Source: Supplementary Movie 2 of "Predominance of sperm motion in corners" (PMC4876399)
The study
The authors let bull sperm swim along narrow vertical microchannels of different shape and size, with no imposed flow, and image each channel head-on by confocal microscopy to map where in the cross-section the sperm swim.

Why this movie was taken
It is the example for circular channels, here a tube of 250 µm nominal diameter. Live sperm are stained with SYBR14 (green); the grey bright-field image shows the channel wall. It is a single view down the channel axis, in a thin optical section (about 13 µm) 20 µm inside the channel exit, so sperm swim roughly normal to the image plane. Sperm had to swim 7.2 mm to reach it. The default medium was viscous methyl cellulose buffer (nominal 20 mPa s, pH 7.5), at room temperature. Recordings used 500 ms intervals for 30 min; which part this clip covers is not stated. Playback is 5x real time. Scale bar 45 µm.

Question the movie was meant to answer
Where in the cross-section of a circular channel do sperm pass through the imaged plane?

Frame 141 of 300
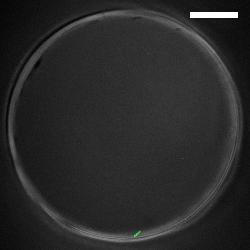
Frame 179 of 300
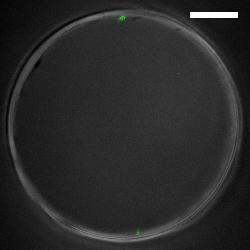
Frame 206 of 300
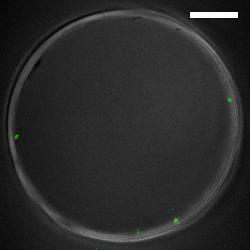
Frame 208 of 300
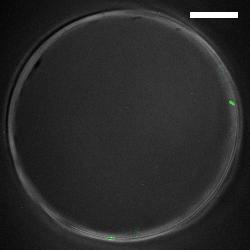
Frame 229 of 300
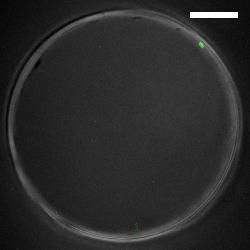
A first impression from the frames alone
Held sperm pivots through about 90°, slows, and stops perpendicular to the wall instead of spinning. Seen: a head lying nearly along the wall in frame 137 is oblique by 141, steeper by 146 and 154, and nearly perpendicular by 163 to 179. It stays within about 3 µm of its site, dims, and remains as an intermittent trace to about frame 274. Established: loosely tethered sperm whose flagella beat can keep rotating about the attachment (mouse, PMC4354980). Inference: a turn that decelerates to a fixed angle looks like relaxation toward a mechanical equilibrium. Flagellar torque could be balanced by a stiffening or multi-bond adhesion at the head tip, or the flagellum could be losing drive. The wall may thus capture a small fraction of its followers by a hinge that locks, which neither wall-following nor free tethered spinning explains. The slice shows a projection only, so part of the apparent turn could be tipping about another axis.

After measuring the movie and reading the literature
One stalled sperm slowly turns upright on wall
One bull sperm stopped at the wall of a narrow tube and its head turned ever more slowly from lying along the wall to standing across it; a second sperm made about two thirds of a similar turn while still drifting, and what drives the turn was not tested.

The cause of this turn could not be tested: the tail is unseen and there is no z-stack, dead-cell stain or wall-coating control. What follows is firm on motion and tentative on mechanism.

Most sperm in this tube pass the thin slice along the wall within a few frames. One does not. From about frame 129 a head brightens at six o'clock and can be followed as one object to about frame 231. Measured from brightness, its angle to the wall is about -18 degrees at frame 134, 33 at 141, 65 at 154 and roughly 75-85 in the 170s to 190s. The turn slows from about 15 degrees per second to under 1. Two methods give an exponential time near 5 s and reject a constant rate. The slowing is not perfectly smooth: it pauses near frames 142-145, and a continuing slow creep fits slightly better than a hard stop. Drift and duplicate frames are excluded. So the first reader's observation holds, trimmed in two ways: the trace after about frame 235 is compression residue, and "stops" should read "slows almost to nothing".

The proposed locking hinge at the head tip is less well supported. The steadiest point is near the head's middle, not an end. And a second cell, frames 67-86, fell from about 17 um/s to a slow drift and turned from -24 to +47 degrees in the same sense without being pinned. It is an imperfect control: it never became perpendicular, its slowing is insecure, its projected length was shorter, and sliding contact is possible. I favour a stalled sperm turned by its own fading or increasingly resisted flagellar torque, at about even odds. Bond stiffening remains possible. Late dimming may be tipping, leaving the slice or bleaching.

The count is one full case, one partial case, and none in Movie 1, where compression makes the negative weak. The source paper's circular-channel figure and supplement give positions only, with no angles, dwell or attachment.

Attachment and turning are known. Tethered mouse sperm spin or do not spin, and tethered human sperm vary smoothly in turning rate with waveform. The nearest work simulates sperm on an adhesive wall relaxing to a plateau angle, but nearly flat to the wall. What is left as new is one upright endpoint: a modest example of a known kind of behaviour.

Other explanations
1. Adhesion that stiffens or gains bonds until flagellar torque is balanced (first reader), about 0.28. For: about 25 s or more within 1 px and a near-exponential approach. Against: a partial turn in an unheld cell; steadiest point is not an end; the adhesion model PMC5134015 settles nearly tangential, the opposite of what is seen. Not excluded.
2. Tipping or slow roll seen as a projected turn, about 0.14 as main cause. For: single slice, dimming, length falls from about 8-9 to 7 um late. Against: in f135-160 the bar stays thin and 7.5-9.9 px long with no trend large enough to mimic a 90 deg turn. Needs a z-stack.
3. Light damage stopping the flagellum, about 0.05. Not testable here; one literature search found nothing specific.
4. Several cells in succession or a compression artefact, about 0.03. Against: continuous track, two angle methods, changing frames.
Constant-rate spinning is rejected for the held cell by the fits.

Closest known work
Nearest: PMC5134015 (passages opened), simulations of sperm on an adhesive wall. Same: head angle changes gradually and plateaus as bonds form; escaper, rotator and fixed adherer outcomes. Differs: model only, ends nearly tangential. Left as new: one real bull sperm whose head angle slows towards perpendicular, seen end-on in a tube.
PMC4354980 (passages opened): loosely tethered mouse sperm; many spin, some do not, attachment reverses. Differs: no slowing to a fixed angle in the passages read.
PMC5680276 (passages opened): tethered human sperm turn at a rate varying smoothly between 0 and 0.5 Hz, set by waveform. Differs: rotation in the wall plane, other species, thin medium.
PMC4667638 (one passage opened): bull sperm in bulk rotate continuously; at a surface the head stays aligned with it without rotating. Differs: no upright stop in the passage.
PMC7536416 (not opened; search listing only): bovine sperm and oviduct; not a test of this.

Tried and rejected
Green-channel angle: chroma blocks give false jumps and repeated values. First template fit: noisy because angles past perpendicular wrapped; replaced by a check. End-pivot test: neither end is the fixed point. Common turning sense in all cells: 33 of 44 steps were positive in other tracks, but the f67-86 cell supplies many of them, so not claimed. A hotspot at six o'clock: a third cell (f219-227) also lingered there but its angle wandered; too few to claim. Held head up to frame 274: not supported after about f235. A check returned no output.

